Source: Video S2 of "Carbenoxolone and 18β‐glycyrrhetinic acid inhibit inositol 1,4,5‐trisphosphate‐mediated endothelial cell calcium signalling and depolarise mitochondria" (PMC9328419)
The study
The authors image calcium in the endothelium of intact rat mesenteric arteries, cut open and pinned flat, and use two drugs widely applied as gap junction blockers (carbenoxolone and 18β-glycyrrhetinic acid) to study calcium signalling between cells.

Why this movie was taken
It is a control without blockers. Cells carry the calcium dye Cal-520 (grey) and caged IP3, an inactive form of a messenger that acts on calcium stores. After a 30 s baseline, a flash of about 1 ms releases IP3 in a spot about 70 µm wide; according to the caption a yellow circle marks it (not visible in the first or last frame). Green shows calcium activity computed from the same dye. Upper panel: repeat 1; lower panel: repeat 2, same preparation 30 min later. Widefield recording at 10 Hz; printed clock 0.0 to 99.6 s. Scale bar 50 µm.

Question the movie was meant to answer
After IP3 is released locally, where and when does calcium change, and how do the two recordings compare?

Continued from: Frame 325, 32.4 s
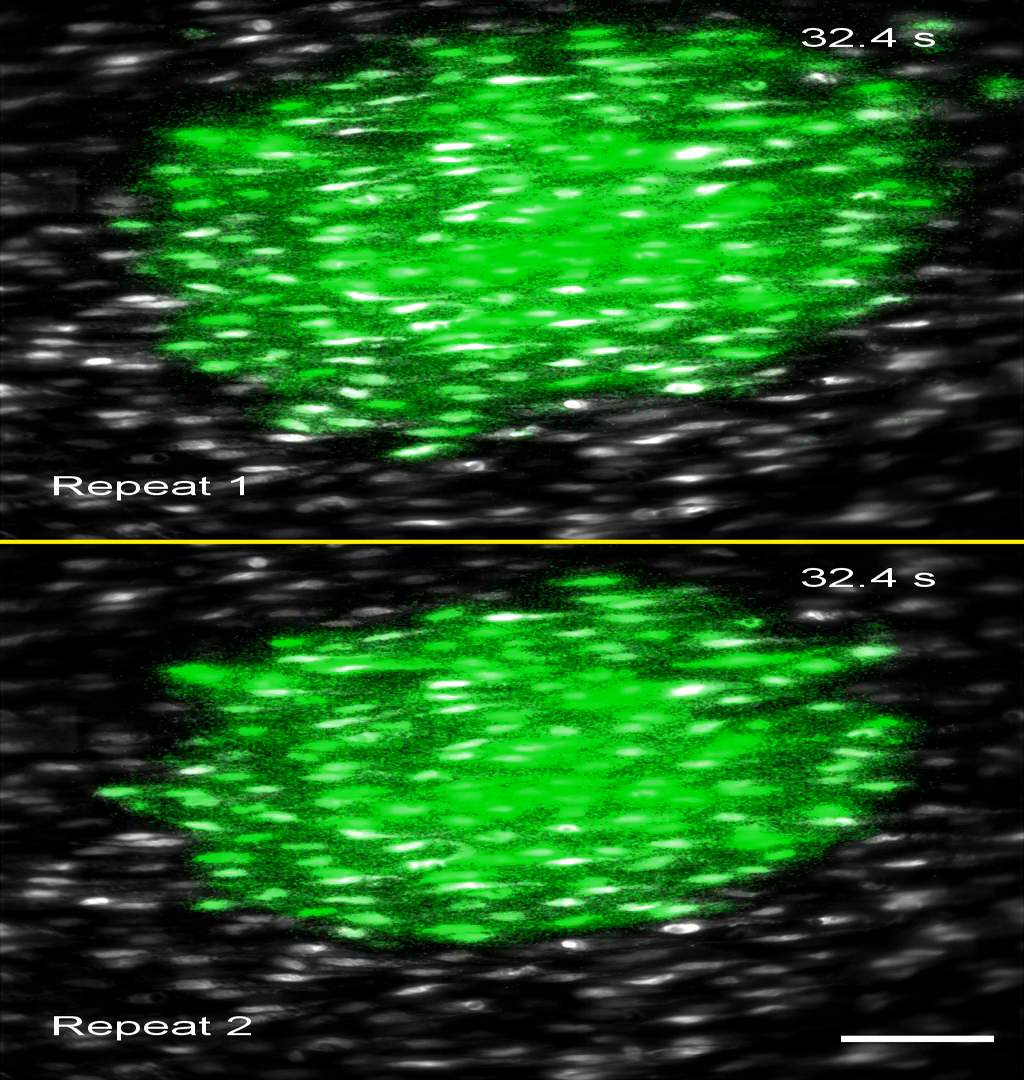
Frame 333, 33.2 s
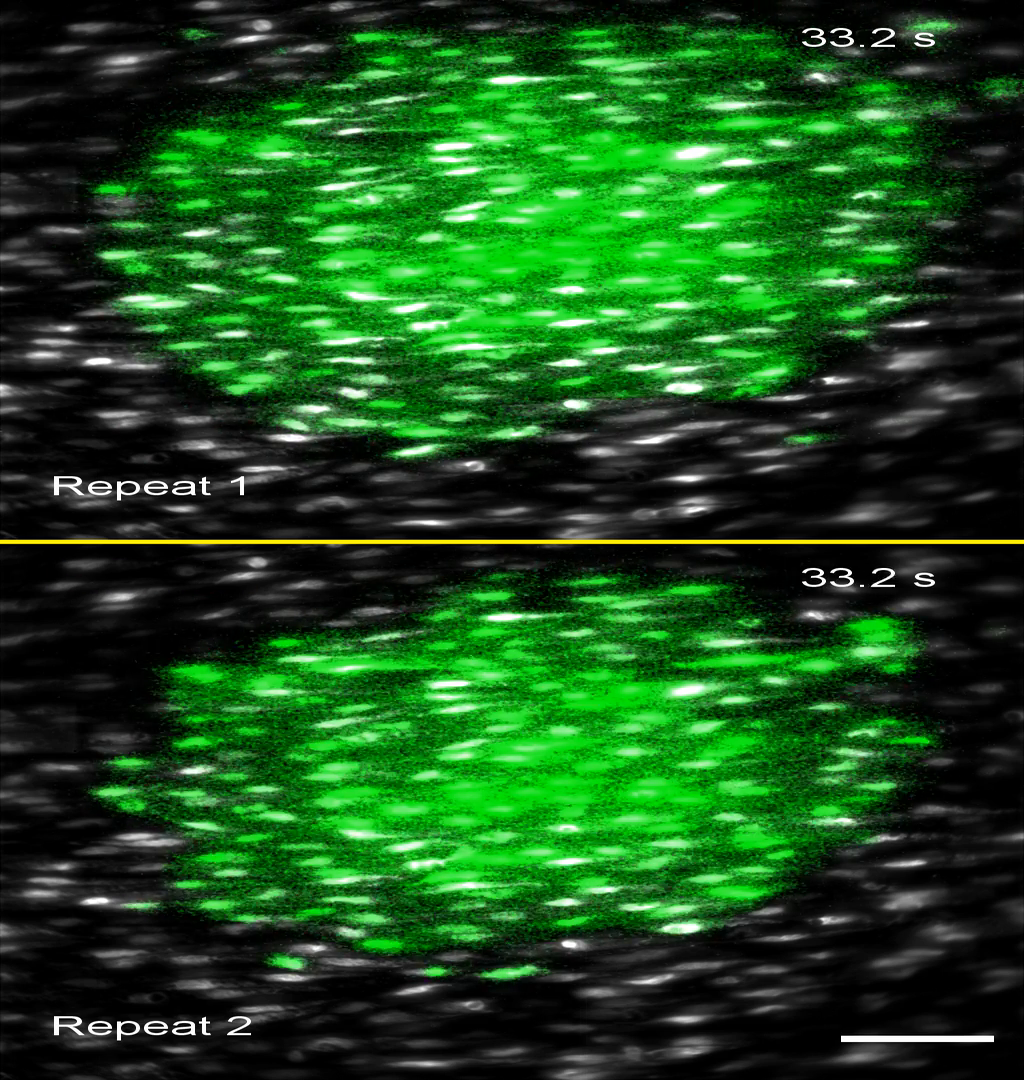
Three seconds after release, the endothelium is still recruiting single cells at the rim while calcium falls back behind them, with the strongest activity now shrinking toward the targeted region. In repeat 1 one end gains several cells in different rows, only about 5 to 15 µm beyond the earlier edge. In repeat 2 a cell beside the active projection at the other end switches on by 32.8 s. That contact suits IP3 passing between neighbours.

Along one flank, however, repeat 2 activates separate cells beyond unmarked ones. One appears as a small spot at 32.8 s and is marked along its length by 33.2 s, probably as store release spreads inside it. What looks like the same cell also joins in repeat 1, there touching the active edge, so a reproducible low threshold or IP3 dose is likelier than chance firing. Such long delays fit near-threshold IP3, whether it arrived through junctions or came from stray light.

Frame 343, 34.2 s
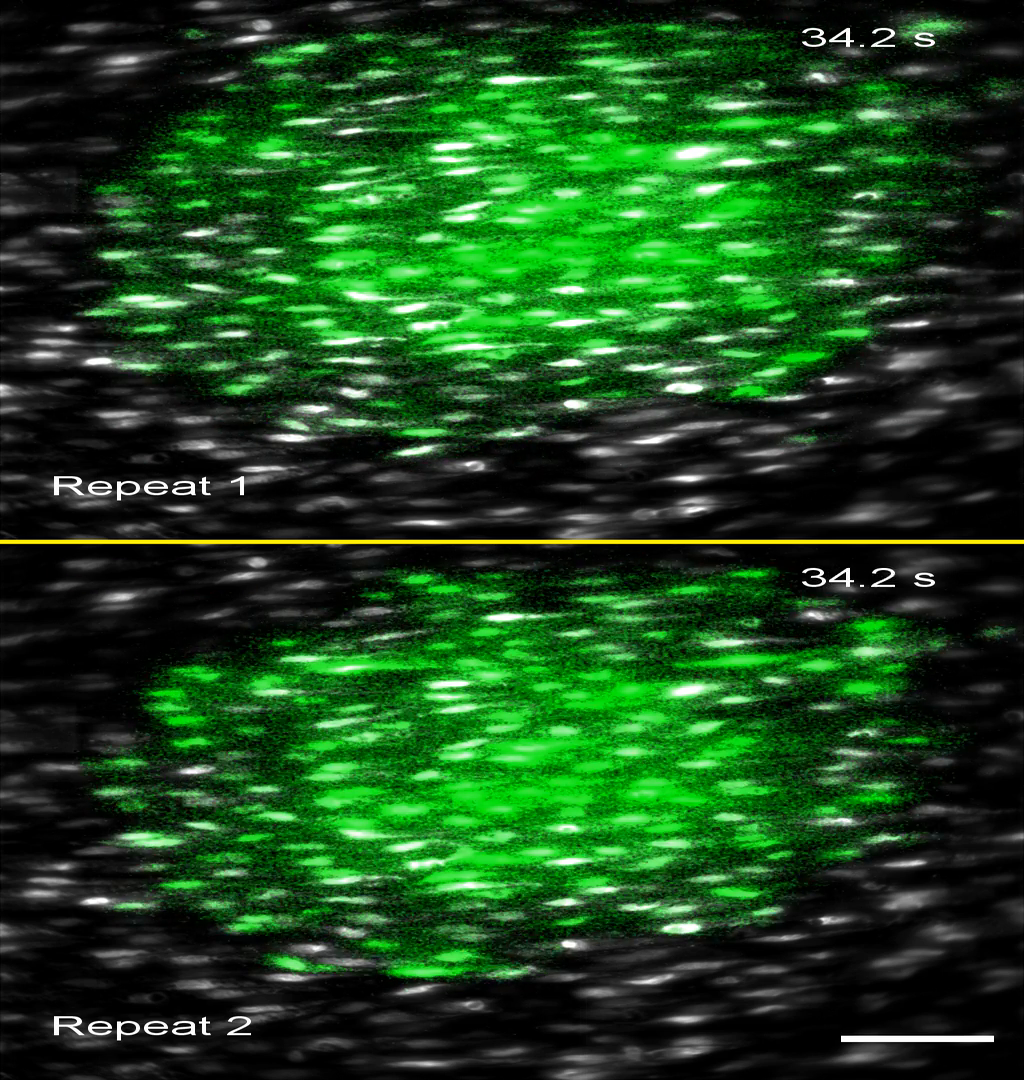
Calcium release is now sparse, passing through individual rim cells while most of the outer patch recovers. The clearest case is along the flank in repeat 2, where one of the separate small spots lengthens from roughly 10 to 25 µm by 33.6 s, probably a regenerative calcium wave as each IP3 receptor cluster triggers the next. At tens of µm/s, this pace is typical of waves within cells. A cell alongside joins by 34.0 s, a sequence consistent with IP3 or calcium crossing a junction, though independent delayed release remains possible.

Repeat 2 also adds cells at both ends. One bright cell at the rim was already active in repeat 1 at 33.2 s, and a distant one faintly matches another, so part of the difference remains delay. Repeat 1 gains a few flank cells, but its isolated flank cell is already fading. Activity persists most strongly in the target, consistent with IP3 lasting longest there while pumps restore calcium farther out.

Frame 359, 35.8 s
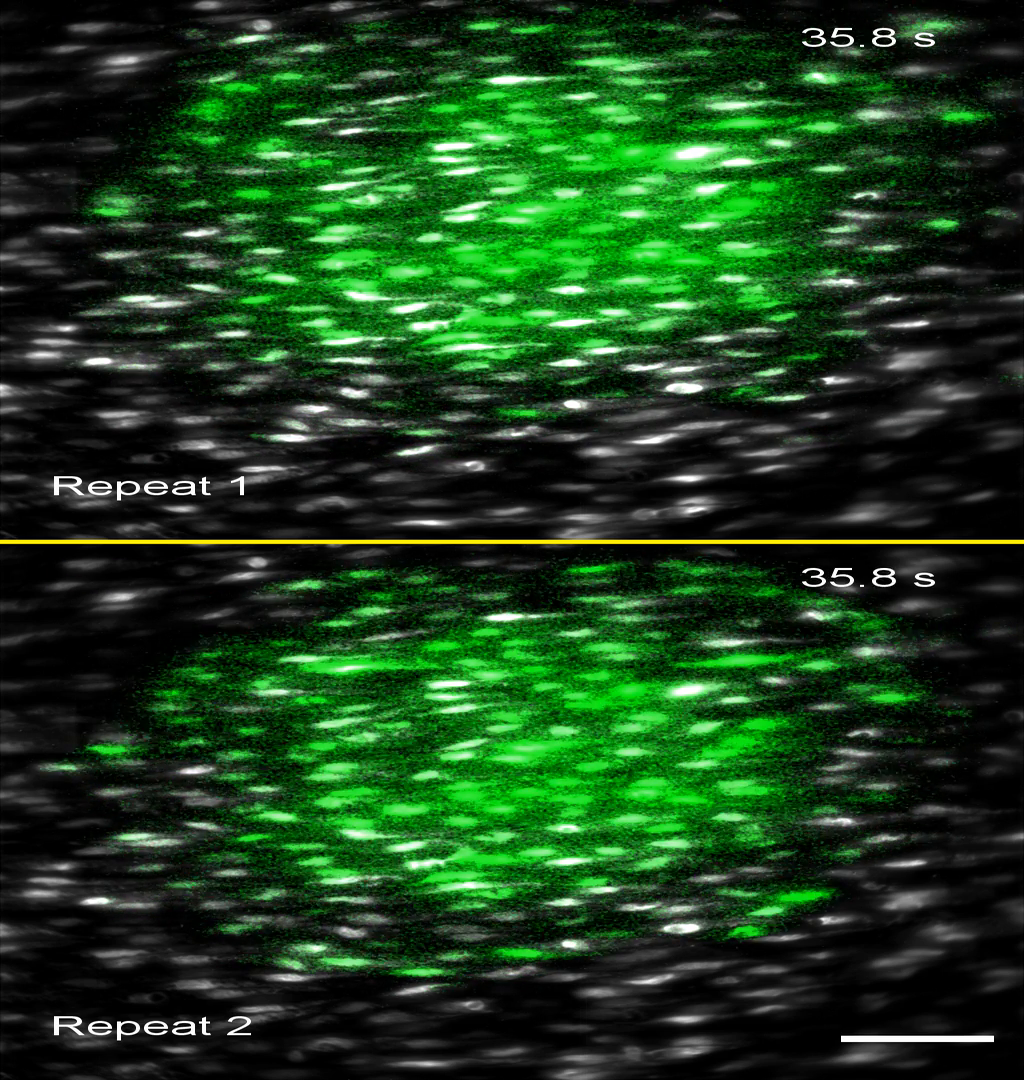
Calcium release continues as late events in single rim cells, while most of the outer patch keeps recovering. The clearest comes at the edge of repeat 2. One cell is bright by 34.8 s, a neighbour about 15 µm away follows by about 35.0 s, and another on its other side by 35.4 s. What look like the same cells fired in repeat 1 about two seconds earlier. There too the inner cell came first, but the two outer ones lit in the opposite order. Spread from the inner cell to each neighbour remains possible, but the exchange argues against a single fixed route or a fixed ranking of IP3 dose or sensitivity.

The lag is not fixed. A flank cell lights about 0.4 s later in repeat 2, against roughly two seconds for the group above. Near-threshold release probably adds this variable delay.

Some cells that responded at the flash brighten again, one near the patch edge by about 35 s in both repeats and others near the target in repeat 2 by 35.6 s. This is renewed store release: cells that have already responded are not simply recovering.

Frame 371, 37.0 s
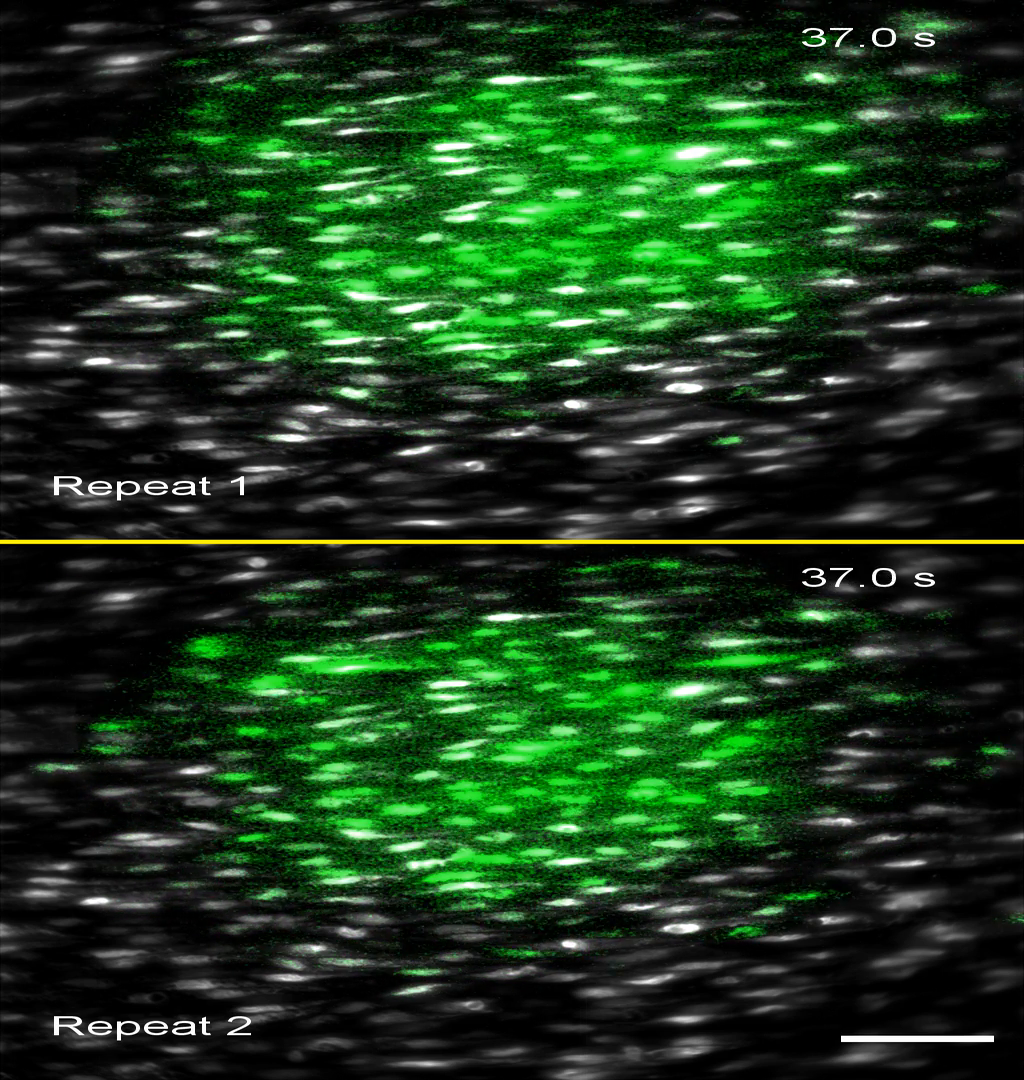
Seven seconds after release, recovery outweighs recruitment, but a few outlying cells are still reaching their release threshold. Along both flanks of repeat 2, cells that responded late are already fading or shrinking to small spots. Pumps have probably begun clearing their calcium within seconds, while the central cells remain active as a group.

The closest match is a rim cell in repeat 1 that was strong at 35.8 s and then fades. What looks like the same cell lights in repeat 2 by about 36.0 s, roughly 1.6 s behind. Cells beyond the opposite end also light in repeat 2, one apparently matching a cell already active in repeat 1. A repeatable IP3 dose or sensitivity would explain this; so would the same coupling route used twice. Not all the activity is new: a few end cells of repeat 1 that responded within a second of the flash fire again by about 36.5 s.

Repeat 1 also gains an isolated flank cell by about 36.6 s, with unmarked cells between it and the patch and no active match in repeat 2. Near-threshold or spontaneous release fits better than strict relay, although IP3 could cross intervening cells without triggering visible release.

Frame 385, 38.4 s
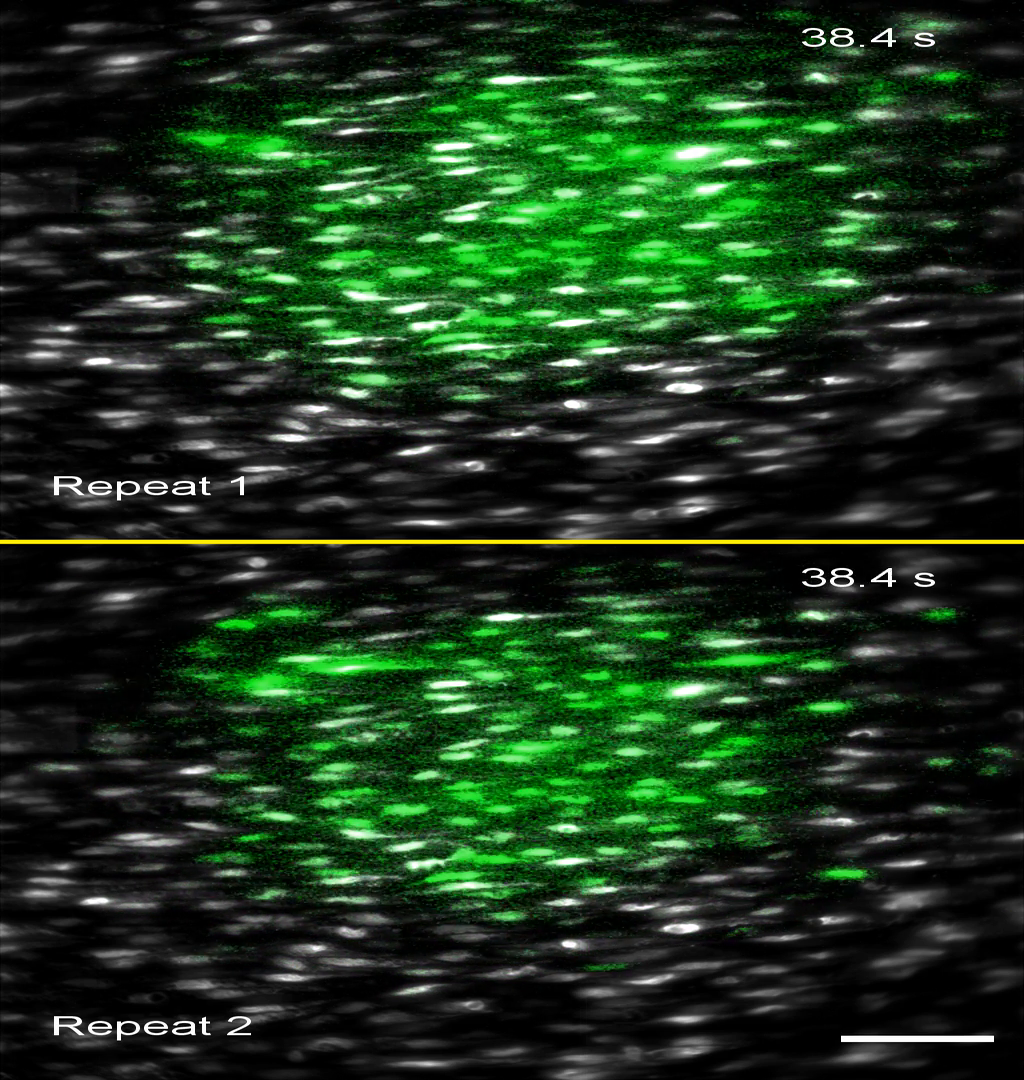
Eight seconds after release, the outer endothelium is entering a second round of firing, while the central patch stays active and subsides slowly. In repeat 1, several cells along one flank and at both ends that responded just after the flash, and had largely recovered, fire again from about 37.4 s. This is renewed release from refilled or only partly emptied stores, about six to seven seconds after the first transient. At one end, adjacent cells brighten together. Repeat 2 has fewer such cells.

Along one flank of repeat 2, a cell fades as its neighbour, about 20 µm along the rim, switches on by 37.6 s and remains strong. This could be a hand-off, but what looks like the same neighbour fired near 33.0 s in repeat 1, at nearly the same moment as its partner. So the pair has no fixed order, and this cell's lag between repeats is over four seconds. A second flank cell appears at the same time and is nearly gone by 38.4 s.

The lag remains cell-specific: a rim cell already active in repeat 1 at 37.0 s lights in repeat 2 by 38.0 s, whereas a distant one lights in both within about a second. Repeat 1's isolated flank cell has largely recovered without visibly recruiting neighbours, so release in one cell need not spread.

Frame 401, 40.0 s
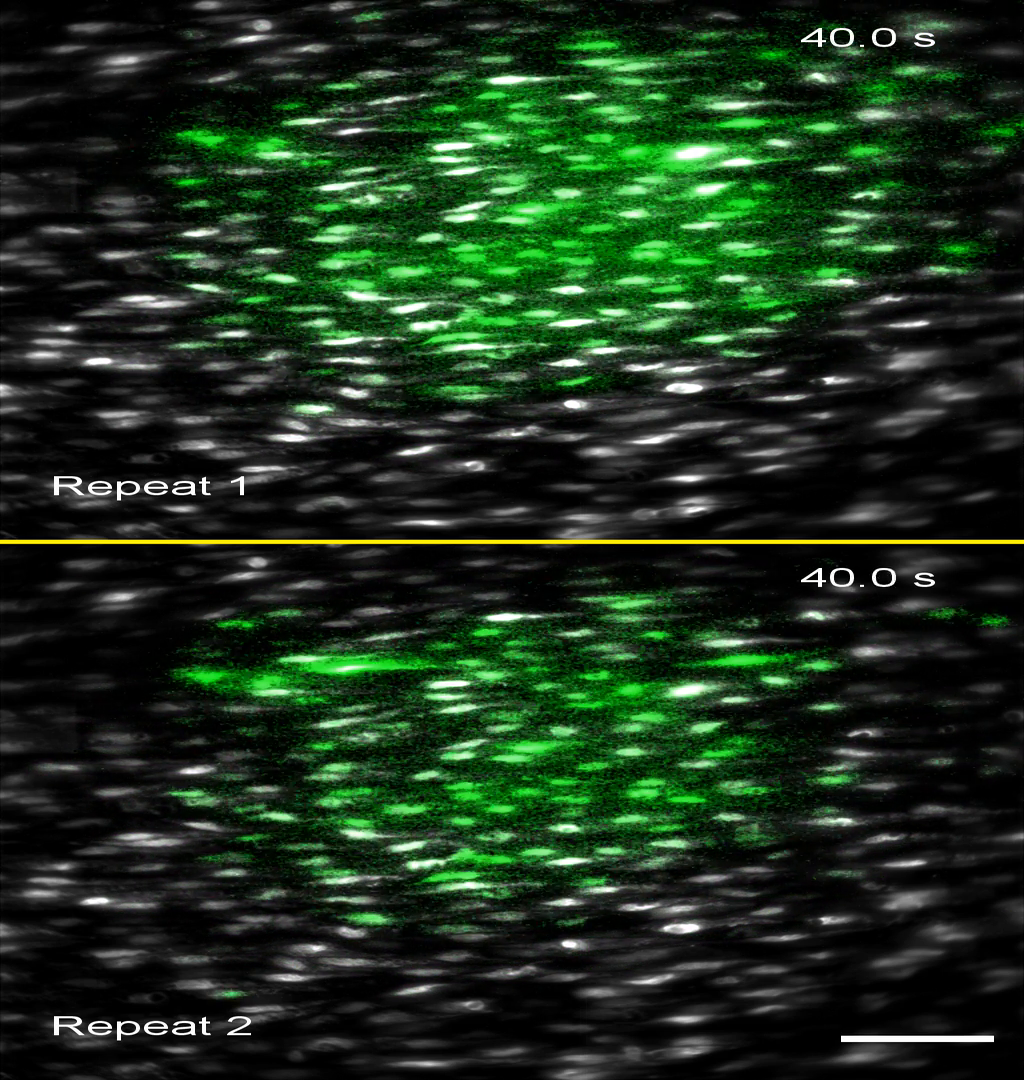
Ten seconds after release, the rim is still firing cell by cell, and most of these transients come from cells that already fired once. In repeat 1, flank cells that responded within a second or two of the flash and then fell quiet fire again between 38.5 and 40 s. What appear to be the same flank cells follow in repeat 2 by 40.0 s, more than a second behind, so the second round also keeps its cell identity.

At one end of repeat 2, a cell switches on by 39.2 s roughly 20 µm outward from a neighbour that was already active. Both had responded at the flash, and the matching pair was active in repeat 1 at 38.4 s, so this could be a signal between neighbours or two cells recovering at similar rates. At the opposite end, a distant cell fades as one farther out lights by 40.0 s. That looks like an outward hand-off, but in repeat 1 the outer of these two fired several seconds before the inner one, so a fixed outward route is unlikely.

Repeat 1 also lights distant end cells by 39.6 s, so its wider reach persists. Repeat 2's strong flank cell, on since 37.6 s, is nearly gone by 39.6 s, giving a transient of about two seconds, probably ended by pumps and receptor inactivation.

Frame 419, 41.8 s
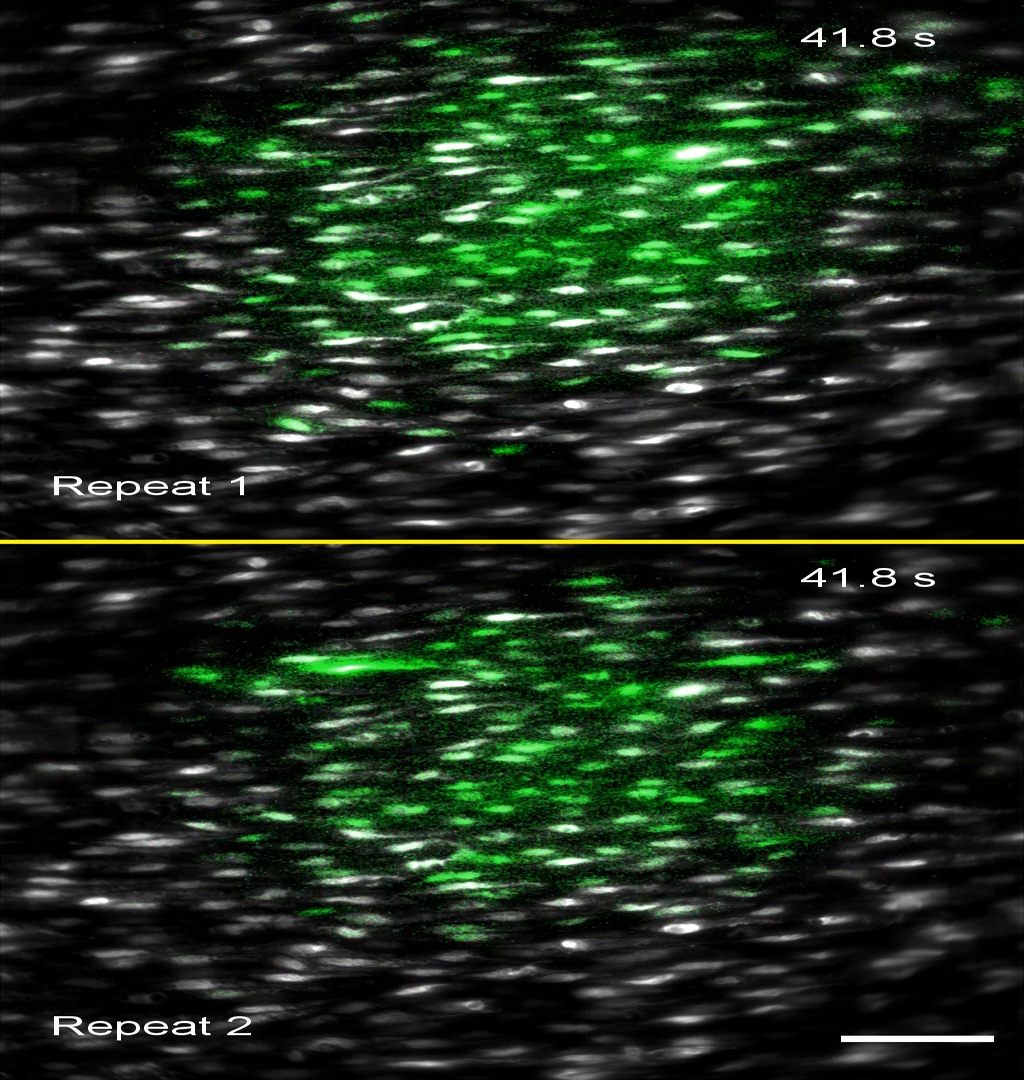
Nearly twelve seconds after release, late firing is now most conspicuous in repeat 1's outlying flank cells, while the centre keeps subsiding and several end cells recover. Most of these flank cells are firing for the second time, about nine to ten seconds after responding to the flash. One brightens strongly by about 40.8 s, some 20 µm outward from a cell that has just faded. Farther along this flank an outlying cell fires at about 40.6 s, before a cell nearer the patch; it too had responded within half a second of the flash. The timing therefore suggests cells recovering and releasing again at their own pace more than a wave travelling outward. At least one cell in the cluster lights with no earlier response, so late recruitment has not quite ended.

Repeat 2 does not reproduce this second firing of the cluster, although the same outlying cell did respond there at about 33 s. Less IP3 or slower store recovery could leave it below threshold. One of repeat 2's rim cells lights by 40.4 s, apparently matching a cell active in repeat 1 at 40.0 s and then fading. Repeat 2's isolated flank cell recovers without visibly recruiting neighbours.

